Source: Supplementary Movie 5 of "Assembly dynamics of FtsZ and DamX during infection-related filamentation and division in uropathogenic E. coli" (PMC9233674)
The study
The authors infect cultured human bladder epithelial cells with uropathogenic E. coli (strain UTI89), expose them to a flow of human urine so that bacteria are released, many as long filaments, then collect the bacteria and film their growth, division and survival.

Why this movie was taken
It is part of the assessment of filament viability. Wild-type UTI89 filaments collected after infection were stained with a LIVE/DEAD kit for 15 min and placed on LB-agarose pads for fluorescence time-lapse. SYTO9 (shown green) marks live cells; propidium iodide (a red dye, shown magenta) is taken up only by dead cells. There are two panels: a larger field on the left with several filaments and a smaller one on the right with one main filament; the black area below the right panel is empty. It is not stated whether both come from the same sample. The printed clock runs from 0 to 57 min over 20 frames, about 3 min apart. Scale bars 20 µm.

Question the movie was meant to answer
What is the live/dead staining of individual filaments, and does it change over the imaging period?

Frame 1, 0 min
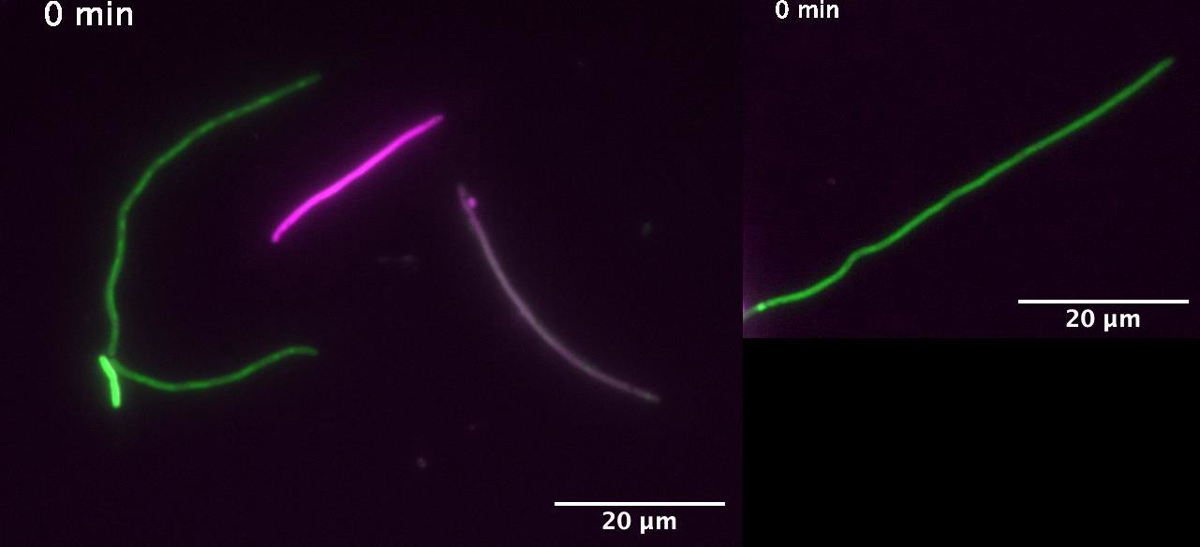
These are uropathogenic E. coli that have passed through bladder cells and been released in urine. Many kept elongating while division was held back, which in a similar bladder-cell flow model requires the division protein DamX (PMC4981707), so a rod of a few micrometres became a filament of tens. On nutrient agar, filaments that survive can resume growth and division, so the question here is which are alive. SYTO9 crosses intact envelopes and binds nucleic acid. Propidium enters only when the inner membrane is breached, where it outcompetes and quenches SYTO9.

At the start the population is already mixed. The long, curved SYTO9-positive cells (about 46 and 25 µm, possibly one filament bent at the short rod) and the filament in the other field (about 60 µm visible before it leaves the field) exclude propidium, so their membranes are apparently intact. The short rod, about 6 µm, stains most strongly with SYTO9 and also gives a weak propidium-channel signal, which could be spill-over or slight dye entry. Its brightness need not mean health, since dead E. coli can take up more SYTO9 than live ones (PMC4337318). A 24 µm filament is filled with propidium end to end, so its barrier has failed along the whole cell. A fourth, about 35 µm, carries both dyes weakly, with a propidium-positive spot beside one tip; it is probably compromised or has lost nucleic acid, but one frame cannot settle that. Faint unevenness in the SYTO9 filaments may reflect spaced nucleoids.

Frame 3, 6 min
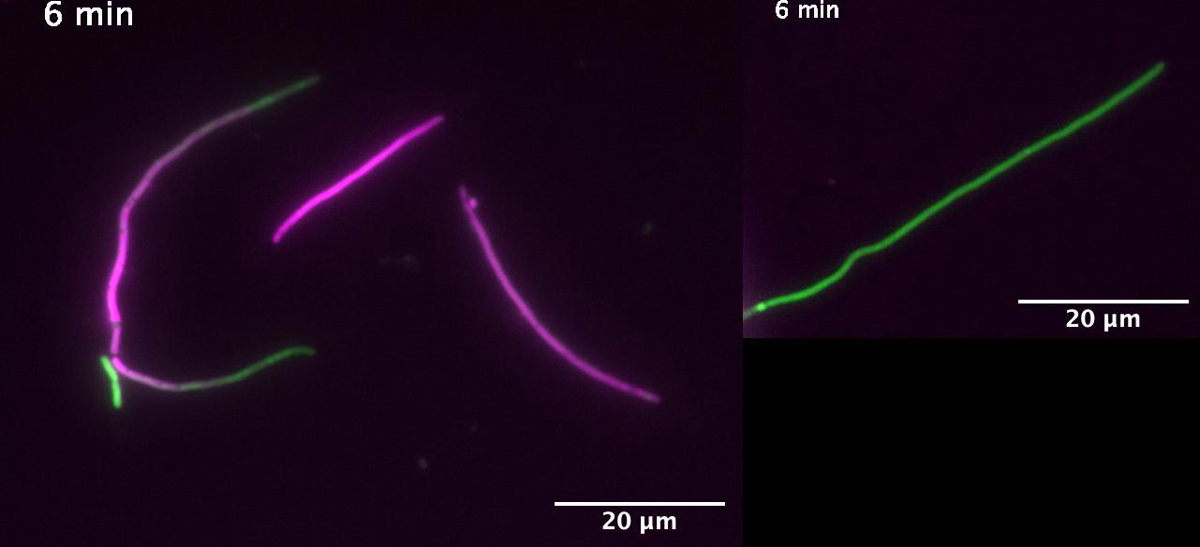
The long curved filament is losing its permeability barrier, and the damage appears local. By 3 min propidium has entered near its bend, strongest beside a narrow dark gap and fading toward the upper tip. By 6 min the stain reaches most of the upper arm and starts down the lower one, while both far ends keep SYTO9. A probable explanation is a breach near the bend, with propidium diffusing along the cytoplasm but slowed as nucleic acid captures it and SYTO9 is displaced. Progressive envelope failure could look similar. The abrupt step at the gap suggests a septum or a break in the cytoplasm, so the arms may not form one open compartment. Its earlier "intact" status was only a snapshot. Phototoxicity or the move to agar could contribute.

The fourth filament gains propidium almost evenly along its length, confirming it as compromised.

The other field's filament still keeps nearly all propidium out, yet it is shrinking instead of growing: its far tip draws back by about 1.3 µm in 6 min, roughly 2% of its length, while its near end stays fixed. It is probably losing turgor as osmolytes leak or water leaves for the agar; E. coli attacked by the peptide LL-37 also shrink when their membranes are permeabilised (PMC5509375). The short rod shows no rise in propidium.

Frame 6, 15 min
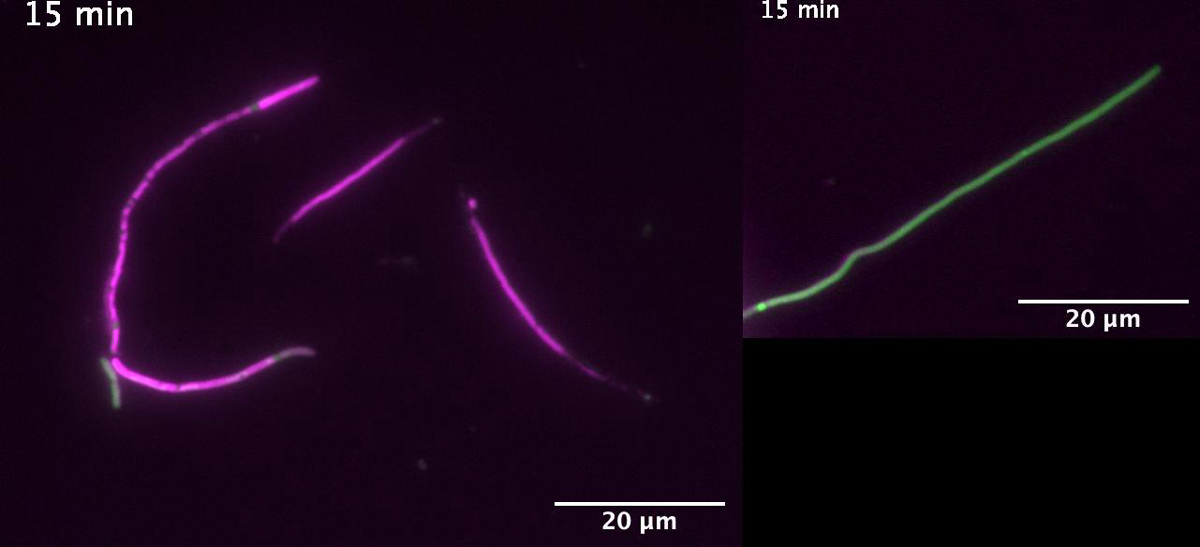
The long curved filament has now lost its barrier along almost its whole length. Propidium advanced about 14 µm along the lower arm in 9 min, far slower than a free small molecule would diffuse, which supports capture by nucleic acid. One breach near the bend no longer explains everything: the upper tip filled between 9 and 15 min and became brighter than the segment behind it, across a narrow SYTO9-retaining gap. That tip is probably a separate compartment that failed on its own. The upper arm's stain also breaks into beads, perhaps condensed nucleoids or fragmented cytoplasm.

The two other propidium-filled filaments empty at their ends, as blocks with nearly fixed inner edges. The 24 µm filament also dims in its middle, so nucleic acid or dye is probably being lost. The fourth filament's middle instead brightens until 12 min, so its cytoplasm may be drawing together there. Neither change means recovery.

The short rod loses about half of its strong SYTO9 signal without gaining propidium, so its mixed look comes from dye or nucleic acid leaving, or SYTO9 bleaching, not from fresh propidium entry.

The other field's filament stops shrinking by 12 min, about 1.8 µm shorter than at the start. By 15 min propidium is rising along its whole length, most toward its near end, while its SYTO9 has hardly fallen. No growth or division is visible.

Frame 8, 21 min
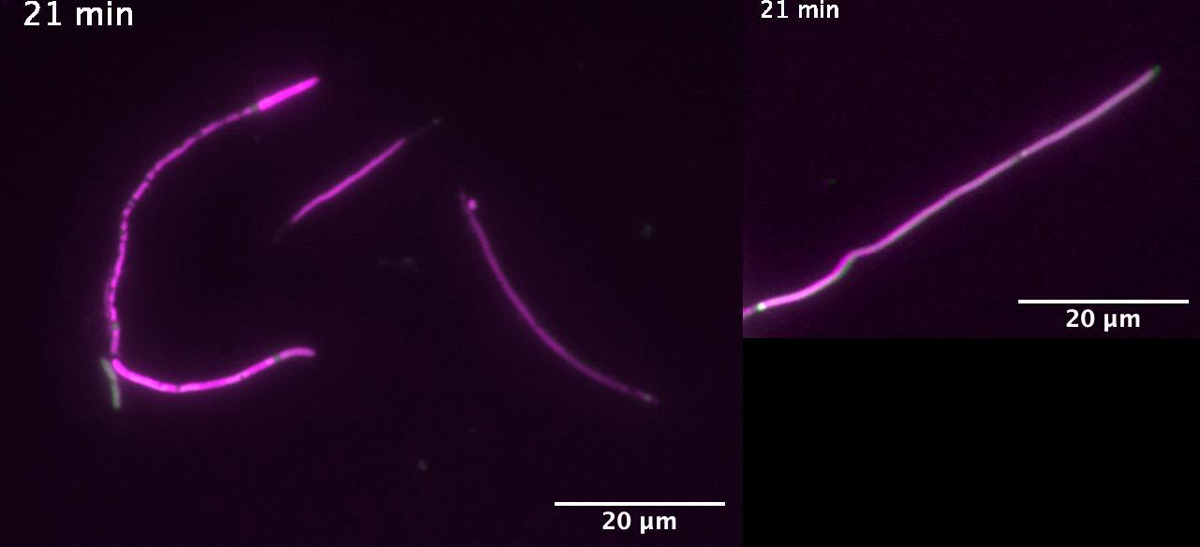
The last clearly SYTO9-positive filament, in the other field, now loses its permeability barrier, confirming the early entry seen at 15 min. Propidium strengthens along nearly its whole visible length at 18 and 21 min, most strongly from the kink toward the near end, while the far tip still holds SYTO9. This graded rise lacks the slow front seen in the curved filament, so the envelope probably became leaky at many sites, though fast spread from the near end remains possible. The two-toned edge at the kink is probably channel misalignment.

In the curved filament, the lower tip also fills, beyond a narrow SYTO9-retaining gap like that behind the upper tip, strengthening the case for separate terminal compartments. The 24 µm filament finishes emptying both ends by 18 min and then holds a stained core of about 16 µm, so loss there has stopped at fixed boundaries. In the fourth filament the middle drops by nearly half while the ends regain stain and the sharp edges blur, as if material that had gathered in the middle is released and spreads along the envelope; total signal falls at the same time, so some is also lost. The short rod keeps losing SYTO9 slowly with no propidium gain, and no cell grows or divides.

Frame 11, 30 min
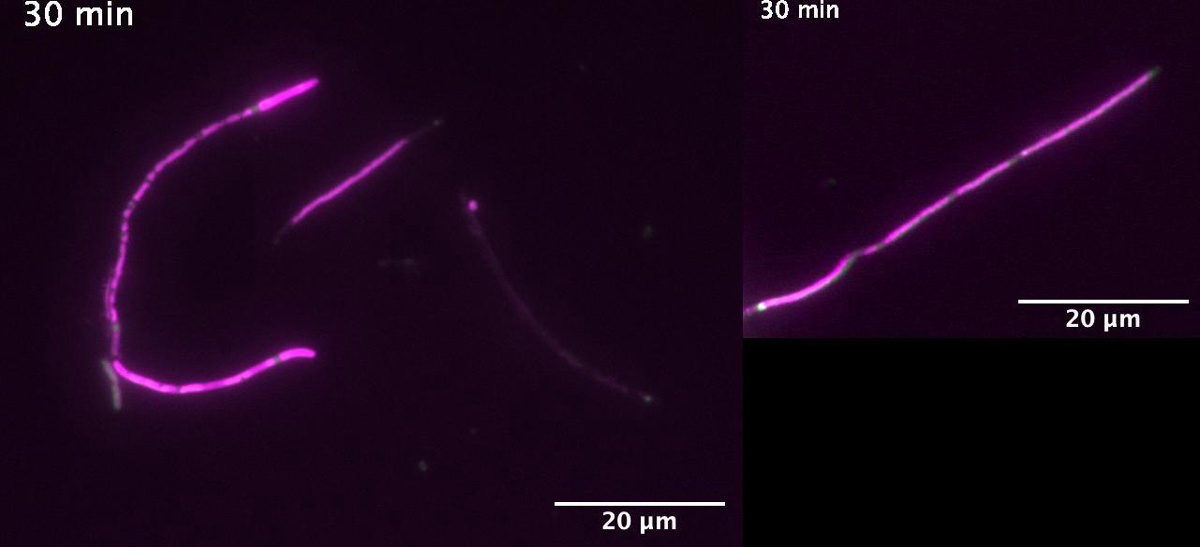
The fourth filament is now losing its nucleic acid and becoming an almost empty envelope. Its propidium signal falls along the whole body together, most visibly by 27 min, and is nearly gone by 30 min, though its outline stays in place. Neighbours under the same illumination stay bright, so bleaching is an unlikely cause. DNA and RNA are probably being degraded or escaping through a badly damaged envelope, after spreading out along it. The bright spot beside its tip persists, so it is probably a separate compartment or trapped nucleic acid.

The curved filament starts to empty in one place too: the short stretch between the bend and the dark gap, close to where propidium first entered, dims while the arms beyond stay bright. The 24 µm filament holds its core, with faint ghost-like ends beyond. Condensed cytoplasm or internal septa could explain this.

The other field's filament completes its conversion to propidium, leaving SYTO9 mainly at the far tip and a few spots. Its signal narrows by about 15% and breaks into segments, perhaps compacting nucleoids. The curved filament's lower tip brightens further, the short rod dims further in SYTO9, and nothing visibly grows or divides.

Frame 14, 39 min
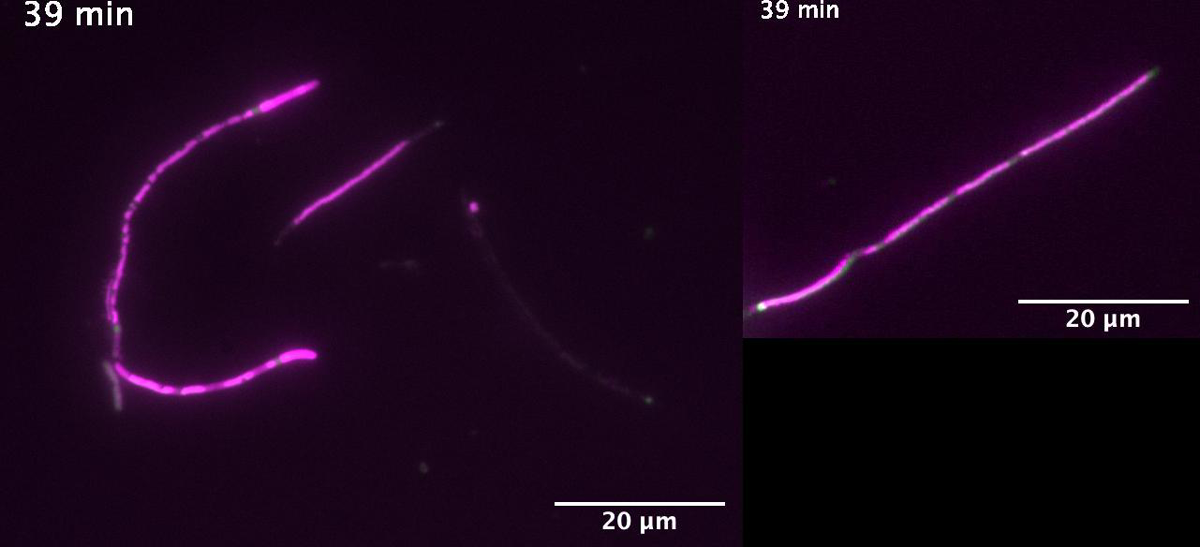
Propidium has stopped spreading, but the curved filament's lower arm is now breaking up inside. At 30 min its stain was nearly continuous; by 39 min it is parting into bright pieces, as two stretches between them lose about a fifth of their propidium while the pieces stay bright. Nucleic acid is probably condensing into the pieces or being lost between them, as happened earlier in the upper arm. The upper arm's beads and gaps hold their positions, so nucleic acid there is not freely mixing. It is probably held in condensed nucleoids, gelled cytoplasm or closed compartments. The base of the lower arm, beside the bend, also begins to dim. The small SYTO9-retaining gaps behind both tips persist, but their weak signal could simply mark regions poor in nucleic acid, so they are not evidence of surviving cells.

The fourth filament dims slightly further while its tip spot remains, consistent with an emptied envelope. The stained core of the 24 µm filament stays steady, which suggests its remaining nucleic acid is retained. The short rod loses about another fifth of its SYTO9, and its weak propidium signal does not rise. The other field's filament stays propidium-filled and segmented. No filament regains SYTO9, elongates or divides.

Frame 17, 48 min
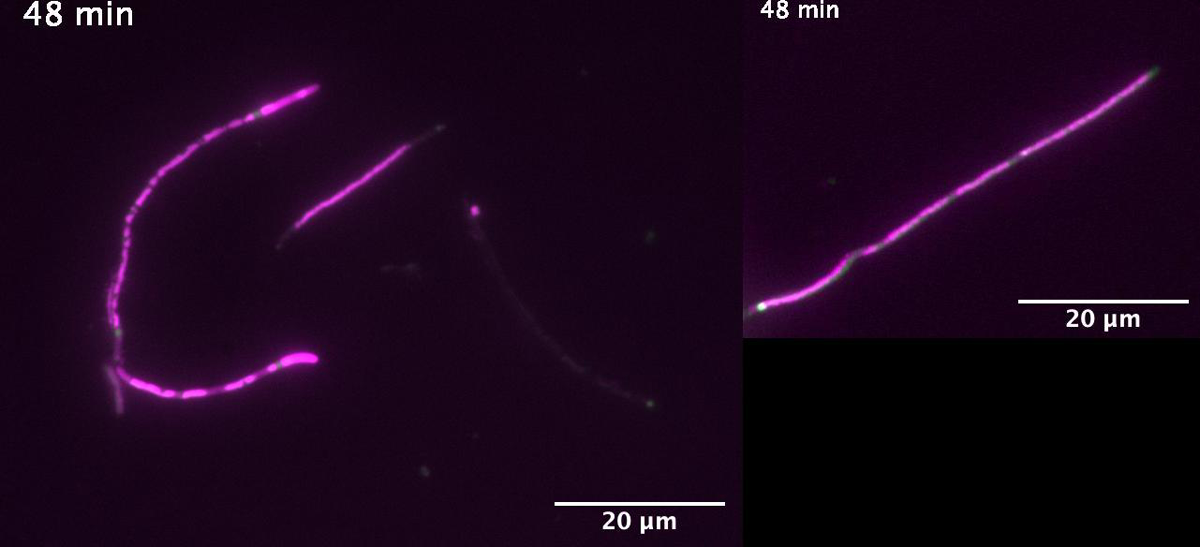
The curved filament's lower arm continues to separate into pieces, and its upper terminal compartment begins to do the same. The stretches between the lower pieces lose about another quarter to a third of their propidium between 39 and 48 min, while the pieces stay bright. The middle of the upper compartment dims by nearly a fifth, leaving bright material beside the gap and near the tip. This delayed version of the upper arm's beading suggests that each compartment follows a similar course after its own membrane failure, although the full, bright lower terminal compartment has not yet done so. Condensing nucleoids or shrinking cytoplasm could draw the stain together; patchy loss of nucleic acid could also contribute.

The short rod loses about a third of its remaining SYTO9 while its weak propidium signal stays level. It therefore looks more propidium-like without new propidium entering; slow leakage of SYTO9 or nucleic acid, or bleaching, fits better than a growing breach.

In the upper arm, beads and gaps keep their places. The 24 µm filament keeps its core boundaries, and the fourth filament's empty envelope and tip spot are unchanged. The other field's filament stays segmented and almost as bright. No cell regains SYTO9, grows or divides, so membrane failure shows no sign of reversing, even on nutrient agar.

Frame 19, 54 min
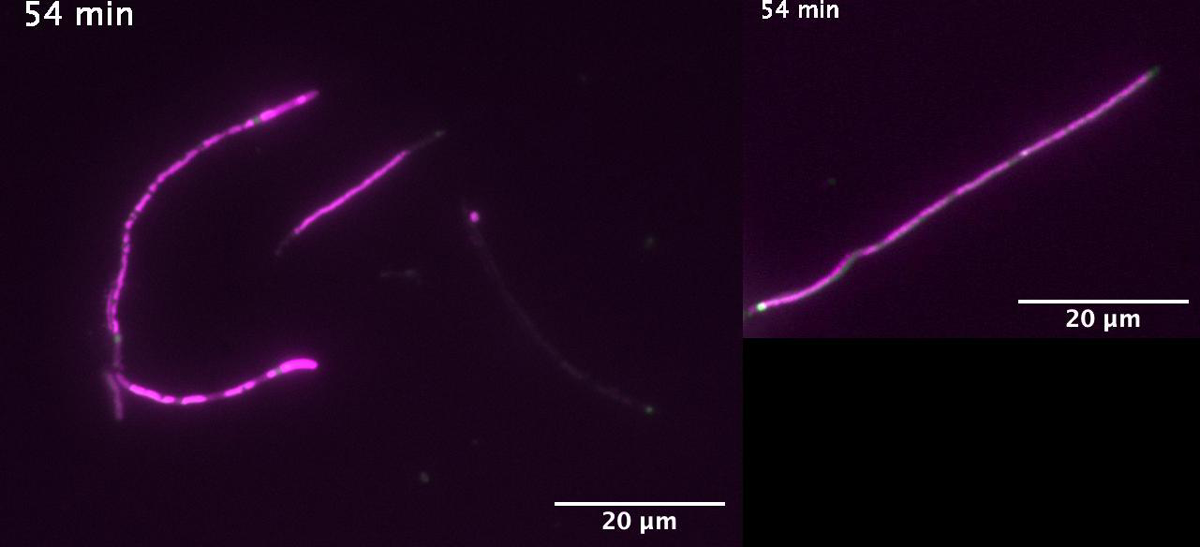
The dead filaments are still degrading slowly inside, with no sign of repair. In the curved filament, the upper terminal compartment, already uneven at 48 min, separates further by 54 min into a bright piece beside the SYTO9-retaining gap, a paler stretch and a small bright spot near the tip. Its nucleic acid is probably condensing or being lost in patches, as in the arm behind it. The lower terminal compartment stays full and bright, so the two ends are ageing differently, which fits their being separate compartments. The pieces in the lower arm now change little.

The other field's filament starts to fade, losing about 14% of its propidium and about 12% of its SYTO9 signal since 48 min. Its width does not change, so a focus shift is unlikely. Because both dyes fall together, the filament is not returning to SYTO9; nucleic acid may be leaving it, though bleaching or weaker excitation could also lower both.

The short rod keeps losing SYTO9 slowly, leaving it dim and mixed. The 24 µm filament's core and the fourth filament's empty envelope are unchanged, and no cell elongates or divides.

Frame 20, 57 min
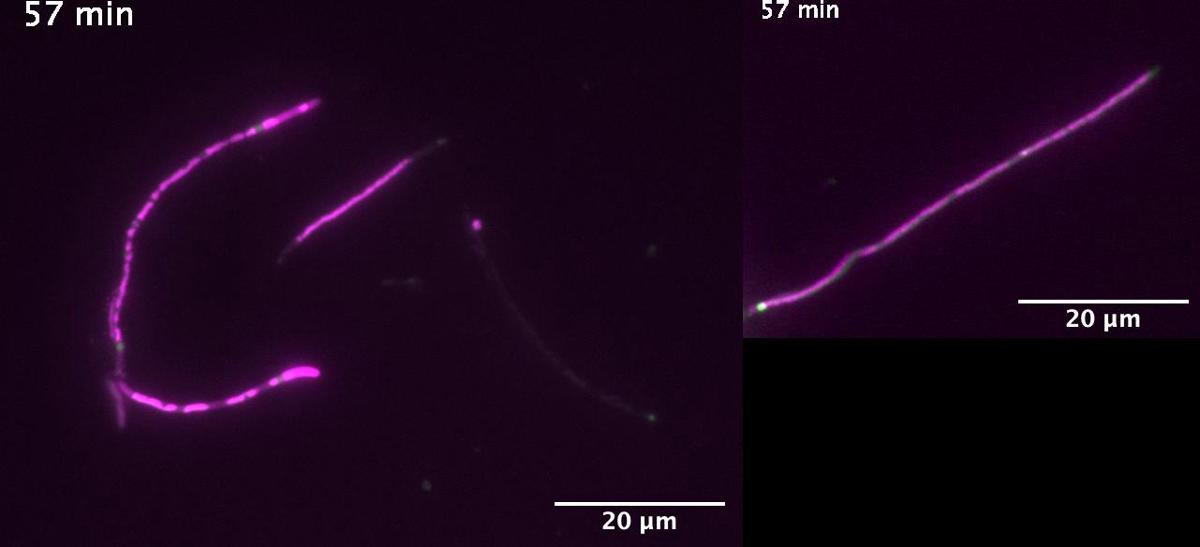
The other field's filament changes most in these last minutes: it loses about another tenth of both its propidium and its SYTO9 signal in 3 min, with no change in width. Nucleic acid may be escaping or being degraded along it, as in the fourth filament earlier, but bleaching or dimmer illumination of that field cannot be excluded. In the curved filament, the upper terminal compartment stays broken up, with a bright piece beside the gap, a still paler stretch and a small spot near the tip, which supports patchy condensation or loss of nucleic acid. The lower terminal compartment stays full, and the beads and SYTO9-retaining gaps keep their order, so the remaining nucleic acid is still immobilised. The other cells are essentially unchanged, and the short rod remains dim and mixed.

Over 57 min, the long filaments that began SYTO9-positive converted to propidium, and none reverted, grew or divided. Early SYTO9 staining therefore showed a membrane intact at that moment, not lasting viability. Infection or urine damage, transfer to agar, dye toxicity and light exposure could each have contributed; this movie cannot separate them. In other work the kit's usual dye dose stopped E. coli growth completely (PMC4243816), so the absence of growth here does not by itself show that a cell was dead.

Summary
Uropathogenic E. coli filaments elongate without dividing, so one membrane breach can expose a long stretch of cytoplasm. Propidium then enters, binds nucleic acid and displaces or quenches SYTO9. At 0 min one filament was already propidium-filled, a fourth carried both dyes weakly, and the long curved filament (possibly two cells meeting at the bend), the other field's filament and a short rod were mainly SYTO9-positive. Propidium entered the curved filament near its bend by 3 min and spread along most of it by 15 min; its lower tip filled by 21 min. The other field's filament first shortened by about 1.8 µm within 12 min, then gained propidium along its length from about 15 min and had largely converted by 30 min. The short rod lost most of its SYTO9 while its weak propidium signal never rose, ending dim and mixed. After death, nucleic acid was partly lost or rearranged: the 24 µm filament emptied at both ends by 18 min, the fourth nearly emptied by 30 min, the curved one became beaded, first in the upper arm and then in the lower, and the other field's filament faded in both dyes after 48 min. No cell visibly elongated or divided.

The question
The movie answers this clearly for these few filaments: staining differed between individuals at 0 min and changed during imaging. The curved filament (3 to 21 min) and the other field's filament (15 to 30 min) went from SYTO9 to propidium. The 24 µm filament stayed propidium-positive, although its ends emptied. The fourth went from weak mixed stain to propidium by 6 min, then lost most signal by 30 min. No cell regained a SYTO9-dominated stain. For viability in general the answer is only partial: the sample is small, and no unilluminated or uninfected control is shown, so damage from infection or urine cannot be separated from dye, agar or light toxicity. In a companion movie (Supplementary Movie 1, not described as live/dead stained), surviving filaments visibly lengthen within 30 to 55 min, but SYTO9 with propidium at the usual dose can itself stop E. coli growth (PMC4243816).

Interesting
1. The curved filament's tips filled later than the adjoining arms, across narrow SYTO9-retaining gaps. They could be compartments sealed by septa, so parts of a filament may die separately. Moderately sure; slow dye spread could contribute. Membrane dye, FtsZ labelling and photobleaching of a cytoplasmic protein would test continuity.

2. Beading appeared in the upper arm by 15 min, in the lower arm between about 30 and 48 min, and in the upper terminal compartment from about 40 min. Nucleoids may condense, or cytoplasm fragment, after membrane failure. The pattern is clear; its cause is uncertain. A labelled nucleoid protein, a cytoplasmic marker and phase contrast would separate these.

3. The fourth filament's stain gathered in its middle by 12 min, spread back toward the ends by 21 min, then vanished along the whole body while neighbours and its tip spot stayed bright. Nucleic acid may be degraded or escape through larger envelope damage. Moderately sure of loss, unsure of route. Restaining with fresh dye, with nuclease mutants and a cytoplasmic protein reporter, would test this.

4. The other field's filament shrank by about 3% before much propidium entered. Small osmolytes may leak, or water leave for the agar, before the membrane admits the dye. The shortening is clear, its cause is not. Pads of different osmolarity and imaging without dyes would test this.

